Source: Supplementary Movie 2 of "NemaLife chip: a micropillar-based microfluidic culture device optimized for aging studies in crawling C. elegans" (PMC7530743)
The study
The authors build a transparent PDMS chip for keeping C. elegans through adult life in a liquid-filled arena of micropillars. They work out washing and feeding routines, and compare lifespan and health measures with other culture conditions.

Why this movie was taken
It is part of the tests of the washing step. Adults and their progeny share one pillar chamber (standard footprint about 60 mm²) while buffer is flushed through; in the protocol this is S-complete from a hand-held syringe. Narrow sieve channels (gaps 25–30 µm) lie at the sides of the arena. The related figure uses wild-type worms 24 h after loading, about 40 adults rather than the usual 10–15; this movie probably matches it, but its caption does not say. Unstained, transmitted-light-type view of the whole chamber; no fluorescent marker. The on-screen label reads "Washing progeny". No clock or scale bar is visible in the frames supplied; frame interval and exact pillar spacing are not stated.

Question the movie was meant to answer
What happens to the adults and to their progeny in a pillar chamber when buffer is flushed through it?

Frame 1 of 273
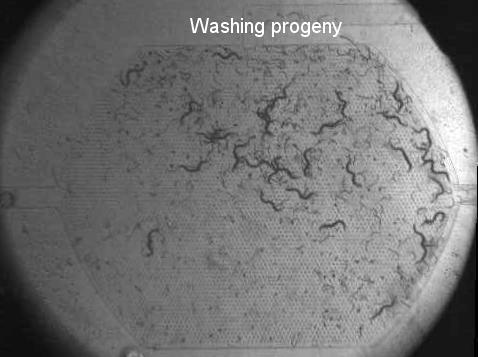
This chamber holds a small two-generation population of *C. elegans*: egg-laying adults and the offspring that would soon be hard to tell from them in a lifespan study. Self-fertile hermaphrodites typically lay a few hundred eggs over several days, and these hatch within roughly half a day, so progeny must be removed repeatedly. The adults, whose thick, gut-filled bodies absorb and scatter the most light, number a few dozen at most, some overlapping in tangles. Most hold several short bends along the body, as expected of worms threading between pillars and pushing against them to crawl, rather than the broad C-shapes typical of free swimming. Among them lie many thin, faint threads, the larvae, and dark specks that may be eggs, clumped food or debris.

Flushing tests a size difference: freshly hatched larvae are known to be about a quarter of a millimetre long and well under 25 µm wide, so they should pass the sieve gaps, while adults, about 1 mm long and wider than the gaps, should be held back, helped by their grip on the pillars.

For now both generations are still inside. Adults crowd one half of the arena and the wall beside one port, perhaps because of food, loading or earlier flow; a single frame cannot show whether buffer is already moving.

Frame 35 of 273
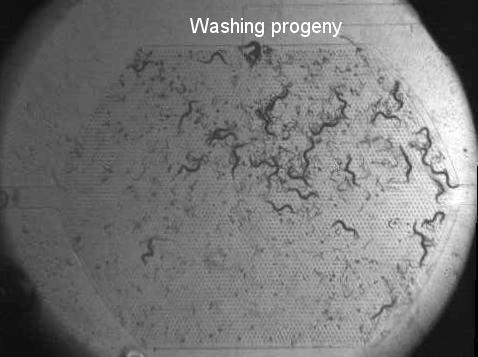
The wash now appears to be under way, and the two generations respond differently. Around frame 20 larvae streak at the side port and its mouth clears within a few frames, so some have probably left there. Most adults stay within about a body length of where they were and change mainly their bends, as if still undulating against the pillars; those beside the port also hold, one now reaching to its mouth. Small bodies carry little muscle force and can slip between pillars, so flow readily displaces them.

Buffer is probably entering through the channel outside the upper wall. Larvae and debris collect just inside that opening, then a dark, folded body, probably one or more adults tangled with them, comes in from the channel and lodges against the pillars.

The pillars sharpen and the upper arena and port side brighten as the larvae start to move, while the lower arena hardly changes. That fits a cloudy suspension, probably bacterial food, being flushed out, and it makes larvae easier to see, so the crowding of threads around the central adults may be partly clearer contrast. Many larvae remain.

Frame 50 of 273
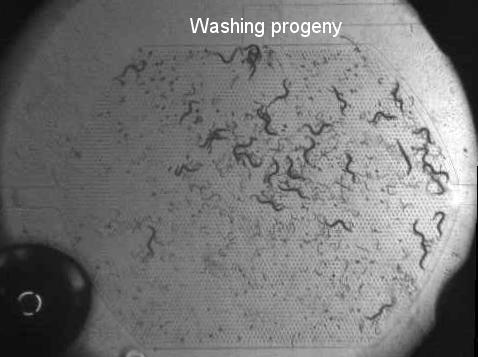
The wash is now separating the generations by moving larvae through the pillar array while the adults hold on. The thin larvae that surrounded adults in the upper arena have largely cleared, by roughly two thirds, leaving compact specks that could be eggs or debris caught among the pillars. The lower arena gains only slightly and the middle thins too, so larvae are not just shifted across the arena: about a quarter of the visible moving threads are gone, and some have probably left it. Many remain through the middle. This supports the idea that buffer enters at the upper wall. Dark, rounded bodies now swell outside the arena on both sides, probably effluent collecting as drops on the chip, though air bubbles are possible.

Adults keep re-bending and shift by no more than about a body length. The one reaching into the side port has drawn back and curled inside, suggesting that active crawling, as well as body size, helps retain adults. The folded mass at the upper wall is loosening, with one end now extended into the pillars. One nearly straight adult barely changes, so not all are equally active.

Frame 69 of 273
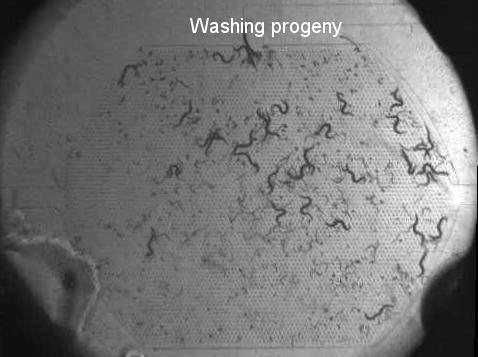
Buffer is probably still passing, but gently, so the worms' own crawling now accounts for most of the change. The larvae stay spread through the middle and lower arena, many around adults, and their fine threads shift in place without streaking in one direction. Their total barely falls, with somewhat more of them in the lower arena, so they are being redistributed more than removed. The upper arena stays largely clear.

The adults keep re-bending among the pillars, and several in the centre crawl up to about a body length in differing directions, unlike bodies dragged passively. The nearly straight adult near the side port now appears bent, so it was probably pausing rather than immobile. The folded mass at the upper wall opens into probably two adults, whose ends reach back into the channel outside. Buffer seems to enter there, so they would be pushing upstream, which favours crawling over being washed out.

On the side away from the crowded port, the drop swells until a dark object touches it, then becomes a ragged, wet-looking patch, as expected of effluent being wiped away. On the port side another drop keeps swelling, so the outflow has not stopped.

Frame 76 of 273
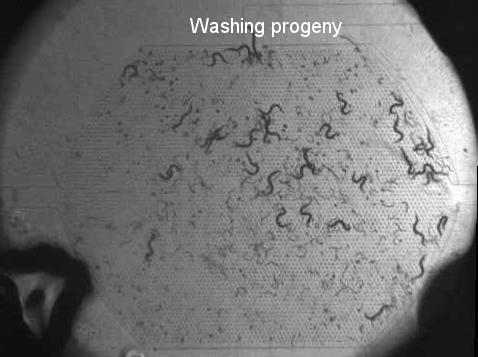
The wash is probably continuing, but so far it rearranges the larvae without visibly emptying the arena. Outside, the wet patch rapidly regains a thick, dark, curved rim as the object covering it withdraws, as a bulging liquid surface would, which favours effluent collecting again after being wiped; leftover liquid pooling back could look similar. On the port side the other drop goes on swelling. Larvae near the leftmost adults blur and change places within a frame or two, faster than the adults beside them. Across the middle and lower arena, larval threads stay abundant with no clear sweep toward one exit, so their own wriggling probably contributes too.

The adults keep their grip and keep undulating. One at the side away from the crowded port opens from a tight coil into an S, another near that port folds up, and few travel far. At the upper wall one adult briefly loops back, then extends into the outer channel again while still anchored at the wall, so it is probably exploring that opening rather than being carried out; a second bends along the inside.

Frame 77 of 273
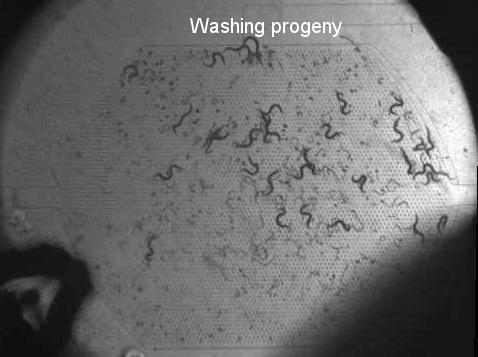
The larvae are still being displaced more readily than the adults, probably by continuing flow. Between the central adults and the side port, larval threads take up new positions and curls in a single frame step, while neighbouring adults keep almost the same bends. Fewer threads lie around the port-side adults, so some larvae may have left there or been carried inward; their own swimming could also contribute, and there is no clear sweep toward one exit.

At the upper wall, the adult that had extended straight into the outer channel now arches back toward the arena. That reversal favours active exploration over being flushed out.

Two adults along the lower port-side edge are no longer visible, but a broad, blurred shadow, probably the operator's hand or syringe, now covers them. Their disappearance, and that of the larvae beneath the shadow, is not evidence of loss.

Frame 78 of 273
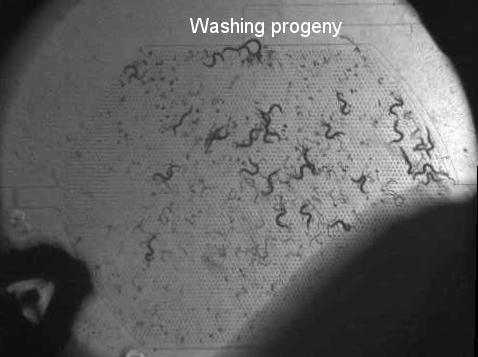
The adults are still holding on while the larvae are reshuffled around them, as expected if gentle flow or the larvae's own wriggling moves the smaller bodies more easily. Between the central adults and the side port, larval threads again change curl and position in one frame step, some appearing as short streaks beside a ring-shaped larva. Without one shared direction, flow and swimming cannot be separated here, and no larva is clearly seen leaving.

Most adults change only their bends. One between the centre and the port opens from a fold into a more branched outline, probably its body overlapping larvae. At the upper wall, the adult's arch lies lower and closer to the arena, which continues its return and strengthens the case for active crawling.

The shadow has advanced to the port, so the two adults just below it are now hidden as well as the two farther along the edge. No loss can be inferred for any of the four.

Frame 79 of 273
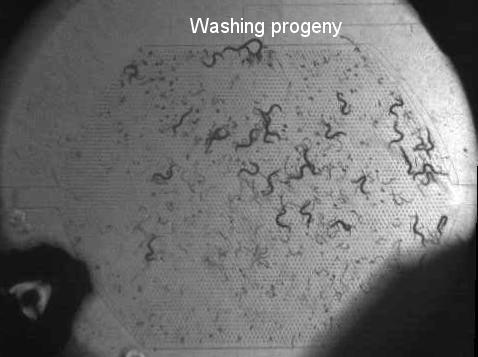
The adults nearest the side port have kept their places through the masked interval, while larvae around them keep moving. As the shadow withdraws, the two just below the port reappear, one in a loose S and the other folded into a hairpin. This confirms that their disappearance was only masking, and their position inside the arena fits retention by body size and grip on the pillars. The two farther along the lower edge are still covered, so nothing can be said about them yet. Larvae are present right up to the shadow's edge, so this part of the arena has not been cleared.

Farther inward, the ring-shaped larva has given way to a looser tangle. The nearby adult's branched outline resolves into a hooked body with fine threads at one end, supporting larval overlap. A soft streak beside the port mouth is a fixed feature and does not mark departing larvae. The adult at the upper wall has barely changed its arch, so its return has paused.

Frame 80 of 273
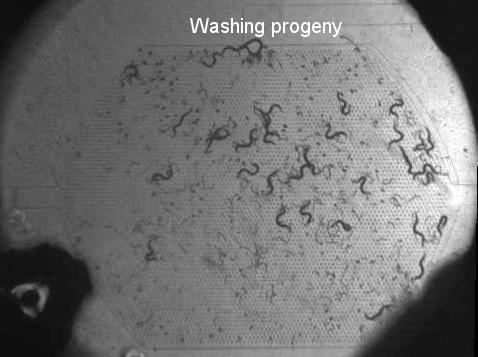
The adults are still withstanding the wash, while larvae continue to change position around them in a single frame step. As the shadow withdraws farther, two more adults come into view along the lower port-side edge, both gently bent and inside the arena. All four adults hidden by the shadow are therefore accounted for, close to where they were before it came. Elsewhere, adults keep almost the same bends, and the one at the upper wall holds its arch.

Larval threads now form a loose ring of arcs around a hooked adult between the centre and the port, where fewer were distinct before. Gentle flow may have carried them against its body, or they may be swimming there; clearer contrast could contribute. No larva is seen passing the port mouth in this step. Many remain across the lower arena, so clearance is still incomplete.

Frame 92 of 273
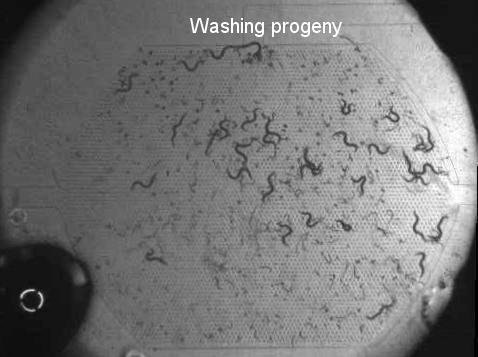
The adults are now crawling through the pillar array under their own power. Flow is probably weak, because they move by up to about a body length in different directions. One adult beside the upper port-side wall bends and heads inward, while an adult on the far side of the group stretches out and moves away from the port. A central tangle opens into separate undulating bodies, and the two adults below the port come into contact and form a U.

At the upper wall, the raised arch flattens and a long body line extends along the inside, probably two adults end to end. The wandering adult has therefore largely re-entered, strengthening the case for active crawling.

The larval ring noted earlier breaks up within a few frames, so it was a passing encounter rather than lasting entrapment. Larvae keep changing curl and neighbours without a shared direction, and many remain. When the shadow leaves, the port-side drop is gone and a thin, glistening film lies in its place, so the operator was probably blotting effluent there; the adults beside it have not been pulled along. On the other side the effluent rounds into a smooth, swollen drop, though the larvae show no matching sweep.

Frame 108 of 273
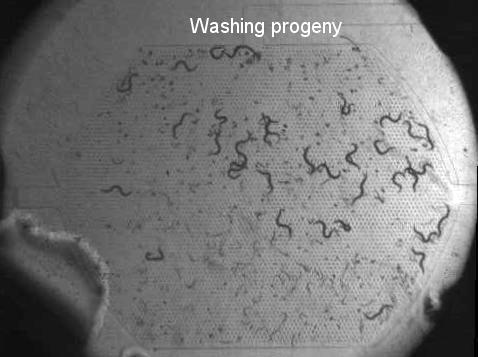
Buffer is probably still passing slowly through the chamber, and the adults crawl against the pillars without being swept along. The drop outside swells steadily, then a fibrous edge, probably an absorbent wipe, takes its place. This strengthens the case for collected effluent over an air bubble, and suggests that the weak flow had not stopped.

The adult farthest from the crowded port advances about half a body length toward the opposite side, its bends reshaping as it goes, while its neighbour only folds into a hook. Such different responses favour muscle-driven crawling, although flow could assist the first. The central tangle keeps loosening into separate worms, and at the upper wall the long body line draws up into a loop and waves lying inside the arena.

Larvae thin by about a third through the middle of the arena, while the lower arena stays as crowded as before. Since the loss is not matched by a gain elsewhere, some have probably left the arena, although none can be followed out.

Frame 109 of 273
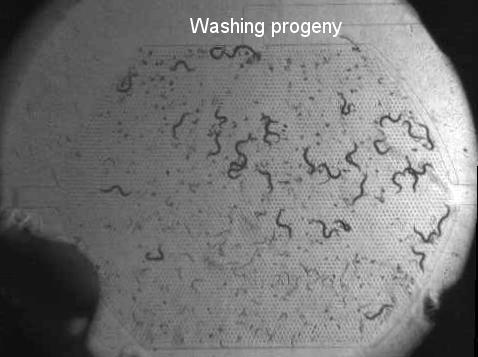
The adults hold their positions while absorbent material is probably drawing effluent off the chip beside them. The two adults nearest it, one in a shallow wave and one in a U, keep almost the same place and bends, so any suction reaching the arena is too weak to pull them off the pillars. Most other adults also barely change. The one near the upper corner farthest from the crowded port tightens its curl in place, which is better explained by its own muscles than by drag.

Larvae are again the mobile fraction. Threads through the middle and lower arena are rearranged in one frame step, and some now lie in long, shallow arcs below the central adults. A brief pulse of fluid, or several larvae wriggling into contact, could produce this; their directions do not agree enough to decide. Many larvae remain, and none is seen leaving. The dark object outside hides only the chip's edge, so it accounts for no apparent loss of adults.

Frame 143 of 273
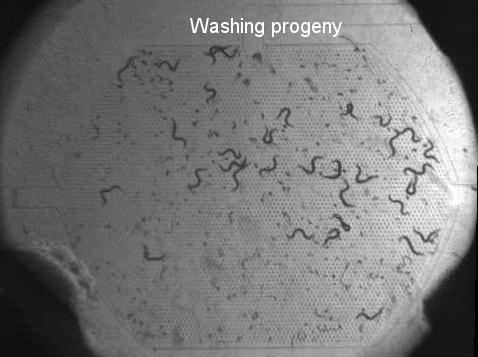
The wash is now thinning out the larvae, and one adult leaves the arena by crawling. The long threads below the central adults break up first, then larvae become gradually sparser through the middle and lower arena, with the lower arena losing about half of its moving threads and some curled ones left along the lower port-side wall. Some larvae have probably drained out, but none can be followed through an exit, and others may have moved to the edges. Clearance is therefore partial.

An adult below the crowded port reaches up to its mouth, stretches straight along the channel outside and draws its whole body in after it, all within a few frames; it does not reappear in the arena. A dark, worm-thick body later shows in that channel and is probably the same animal. Its neighbours are not pulled after it, so its own crawling probably took it there, perhaps helped by outflow. The channel's narrow sieve may still hold it, but lies out of view.

The other adults keep crawling. Two that lay end to end left of the central tangle separate, one heading toward the upper wall and the other away from it, which a shared current would not readily explain. The coiled adult at the far upper corner unwinds and stretches along the edge.

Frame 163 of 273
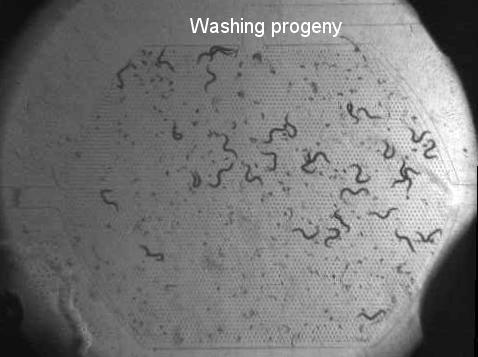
The larvae are still thinning out, while the adults in the arena crawl by muscle power. The curled larvae along the lower port-side wall fade within the first several frames, and by the end few threads remain in the lower arena, about a fifth of what lay there when the decline began. Outside the port side a smooth, dark drop keeps swelling, so slow outflow probably carries larvae away, although wriggling elsewhere could contribute and no larva can be followed out.

The adults meet and part in ways a shared current would not produce. One near the upper port-side wall crawls inward to a coiled neighbour, two between the centre and port become entangled, and the central tangle separates into distinct worms. Below the port, an adult curls, then stretches into a wave heading inward. Others, such as the one left of centre that coils tightly, re-bend almost in place.

The adult that crawled out through the port does not return to the arena, and no other adult is seen crossing the mouth.

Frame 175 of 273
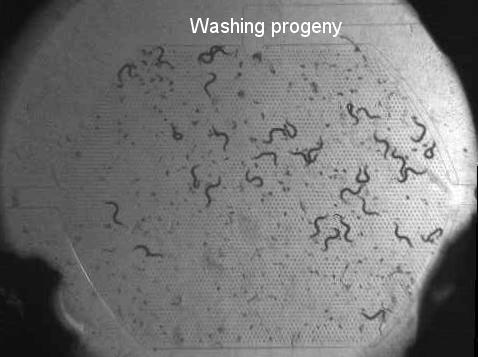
The adults in the arena crawl freely while flow is probably weak. Below the centre, one moves toward two neighbours, forming a loose trio, while a worm nearer the crowded port heads inward. Beside that port, the knotted pair opens into separate bodies, and a neighbour unfolds from a U into a wave. At the opposite side, the upper adult goes from a hook to an S almost in place. These varied, gradual changes fit muscle-driven undulation against pillars better than drag. The adult at the upper wall loops but stays inside.

Further larval loss is not evident. A few small larvae on the side opposite the crowded port drift slowly while changing curl, with no rush toward an exit after the absorbent is withdrawn. Many compact specks stay fixed, so these are probably eggs or debris that the flow does not dislodge.

In the channel beyond the crowded port, a dark, adult-thick body comes into view again at the edge of the field. It is probably the adult that crawled out, still moving in the channel rather than carried away.

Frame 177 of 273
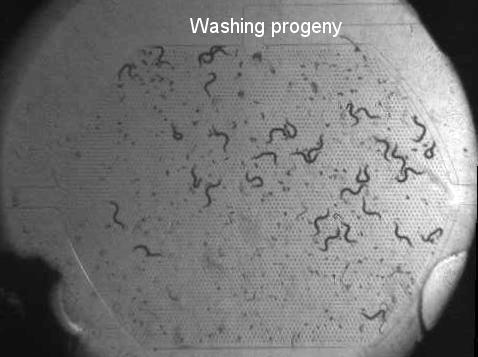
The adults are still holding their places by gripping the pillars, so any flow or suction reaching them is too weak to pull them off. Nearly all keep the same bends while the liquid beside the chip changes abruptly. The dark mass next to the lower port-side wall, which had been swelling smoothly, gives way to a glistening, uneven edge and then to a smooth, bright-centred film. This probably means a large drop of effluent has just been blotted, leaving a shallow layer that bends the light less.

The few movements are small and local, as expected of crawling. An adult between the centre and the port slides clear of its neighbour, and the one farthest from the port edges along with a slight change of bend. A thin larva beside the trio curls and then re-bends almost in place, which favours its own wriggling over being swept along. Larval clearance shows no visible progress.

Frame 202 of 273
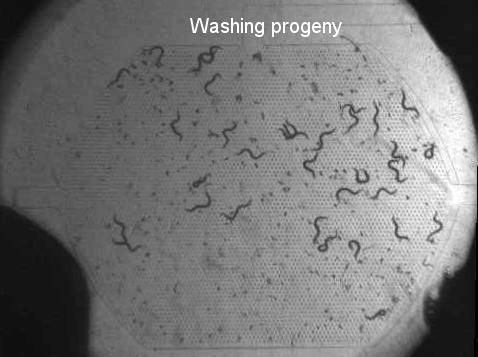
The adults stay in the chamber and crawl in independent directions, although buffer is probably draining again. The drop outside, opposite the crowded port, swells steadily as collecting effluent would, while a ragged-edged object, probably a wipe, replaces the drop on the port side late on.

The two adults nearest the growing drop are not pulled toward it. The upper one undulates inward until it meets its neighbour, and the pair then overlap in a branched outline, so drag there is weaker than their push against the pillars. The tangle right of centre separates into two waves, and the loose trio breaks up, leaving two entwined and one hooked. An adult near the centre uncurls and crawls toward the lower arena, while one by the upper port-side wall straightens and moves toward the upper wall.

Few larvae remain distinct. Some in the lower arena curl and re-bend almost in place, so slow outflow is not visibly sweeping them out, and further clearance cannot be confirmed.

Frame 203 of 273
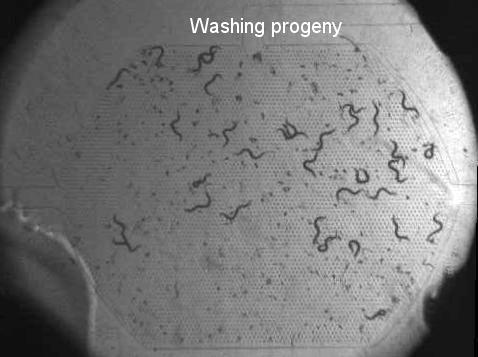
The adults keep their hold on the pillars while effluent is probably being blotted away beside them. The swollen drop opposite the crowded port abruptly loses its dark, smooth body and becomes a paler patch with a bright, ragged rim. This is what a wipe touching the liquid would look like, although a change in how the drop's surface bends the light could contribute.

The overlapping pair of adults nearest the drop is the best test of any suction this creates. Their branched outline keeps the same place and bends, so any pull that reaches them in this step is too weak to overcome their grip. Elsewhere adults make only slight adjustments, such as the hooked worm in the lower arena changing its curl in place, as muscle-driven bending would do.

The larvae show no surge toward the drained side. The few distinct threads and the compact specks stay nearly where they were, so this step gives no evidence of further clearance.

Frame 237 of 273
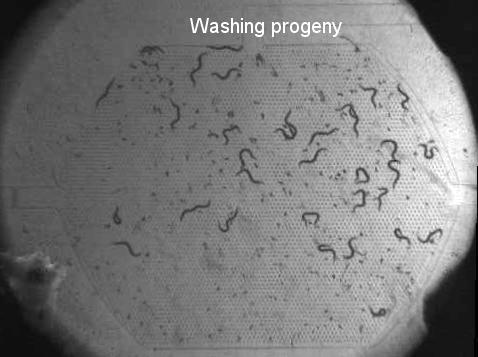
The adults remain in the arena and are crawling apart under their own power, even where effluent is being removed. The pale-rimmed patch beside the pair farthest from the crowded port shrinks steadily away from the chamber to a ragged tuft, which fits a wipe taking up the drop or being withdrawn. Meanwhile the pair slide side by side, line up end to end and part. The upper worm then coils tightly while the lower keeps a gentle wave, so each bends independently instead of yielding to suction.

Left of centre, an adult undulates about a body length toward the crowded port, away from the wipe, and meets a neighbour. The central pair separates into two waves, and the knot near the upper wall opens, one worm stretching along the inside of the wall.

Distinct larval threads become fewer in the lower arena and along its port-side edge, perhaps through slow outflow, though none is seen leaving. Many compact specks stay fixed, so gentle drainage does not dislodge these probable eggs or debris.

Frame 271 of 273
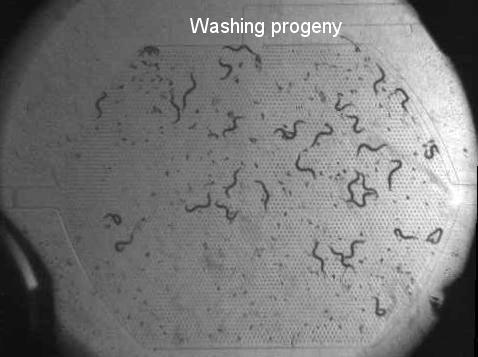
The adults in the arena are still crawling independently, while a single larva shows how much more readily the smaller bodies travel. This thin worm, about half an adult's length and so probably past hatching stage, leaves the entwined pair in the lower arena and moves steadily toward the crowded port. It re-bends along the way until it reaches a hairpin-shaped adult that barely shifts. It then cannot be distinguished, perhaps hidden by that adult. Swimming, slow outflow or both could carry it.

The adults gather and part as muscle-driven crawlers would. Three near the port knot together, while a fourth uncoils, touches them and withdraws. The central pair separates, and the two farthest from the port curl in place. A port-side drop is probably blotted late on, yet the adults beside it do not slide.

The openings still matter for retention. At the upper wall an adult bows partway into the channel where buffer seemed to enter, then lies back inside. In the channel beyond the crowded port a hooked, adult-thick body shows again, probably the worm that crawled out earlier.

Few larval threads remain, but compact specks persist, so the wash looks substantial but incomplete.

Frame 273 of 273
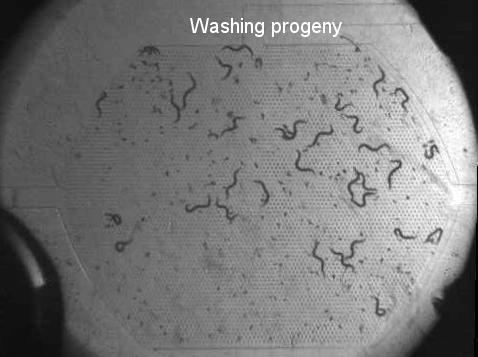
The adults are still holding their places while buffer probably keeps draining, so the recording stops before the outflow does. The glossy drop outside, opposite the crowded port, swells steadily over these last frames, as collecting effluent would. The two adults nearest it do not slide toward it: the lower one closes its hook into a tighter ring almost in place, and the upper makes only a slight re-bend. Muscle-driven bending against the pillars explains this better than drag. Elsewhere adults barely adjust.

No larval surge accompanies the swelling drop, and the compact specks stay fixed, so this gentle outflow does not visibly dislodge the probable eggs or debris. Across the movie, larvae became much sparser while all but one of the adults seen near the exits stayed inside and active; that one crawled out through the side port. This fits the expected size selection by pillars and sieve together, although no larva was followed out. Any eggs left behind could hatch, which would make repeated washing necessary.

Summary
The chamber separates *C. elegans* generations by size and strength. Adults are wider than the sieve gaps and can push against pillars, while young larvae are thin and easily displaced. No clock is visible, so times are frame numbers.

At frame 1, adults crowd one half of the arena among many larval threads. Flow probably begins near frame 20: movement jumps, the upper arena and port side brighten as cloudy fluid clears, and a tangled mass enters from the channel at the upper wall. By frame 50 the upper arena has largely cleared, and about a quarter of the moving threads visible at frame 35 are gone. Through frames 50–92 larvae are redistributed toward the lower arena more than removed. The middle then thins (frames 92–109), and the lower arena loses about four fifths of its threads over frames 109–163. Few distinct larvae remain afterwards. Effluent drops swell on both sides and are blotted repeatedly.

Throughout, adults re-bend, crawl in differing directions, meet and part. One reaches repeatedly into the upper channel (frames 56–77) and returns; another crawls out through the side port (frames 134–137). Compact specks, perhaps eggs, clumped food or debris, persist to the end.

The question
The movie answers the question partly. Adults mostly stay and keep crawling: frames 1, 108, 177 and 273 each show a few dozen inside, and those beside the effluent are not dragged toward it (frames 203 and 273). In the same paper's movie of a chamber without pillars, adults are instead swept to the exit and pile up at the sieve, so the pillars probably provide the grip. Pillars alone are not a barrier: the adult that left entered the exit channel, where an adult-thick body shows intermittently (frames 143–265). The paper's before-washing movie shows the sieve about one adult length along such a channel, just out of view here. Progeny become much sparser, first in the upper arena, then in the middle, then in the lower arena.

Their route is mostly not shown. Larvae streak at the side port as flow starts and its mouth clears within a few frames, but no larva can be followed through a sieve. Flow is inferred from drops, clearing fluid and moving larvae. Adults were not all tracked individually, so complete retention, long-term health and complete progeny removal remain unproven.

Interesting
1. Compact specks outlast the larvae (frames 177 and 273). If they are eggs, washing leaves the next generation behind. I am sure that many specks persist, but unsure what they are. Higher magnification, or watching a washed chamber without adults for hatching, would test this.

2. Adults enter the openings by crawling: one goes out through the side port (frames 134–137), and others reach into the channel where buffer enters (frames 56–77 and 249). Retention may depend on behaviour as well as width. In other post arrays worms push off posts on either side of the body (PMC2430527), so grip could resist flow, but crawling could also take an adult out. I am confident of the exit, less so that flow did not help. Comparing paralysed with moving adults at measured flow rates would separate grip and crawling from size.

3. Adults become more dispersed between frames 1 and 273, yet repeatedly form brief knots. Food loss could trigger searching, flow could stimulate movement, or confinement could make encounters frequent. The spreading is fairly clear; its cause is a guess. Tracking adults washed with or without bacteria, and unwashed controls, then comparing contact durations with simulated random encounters, would distinguish these.

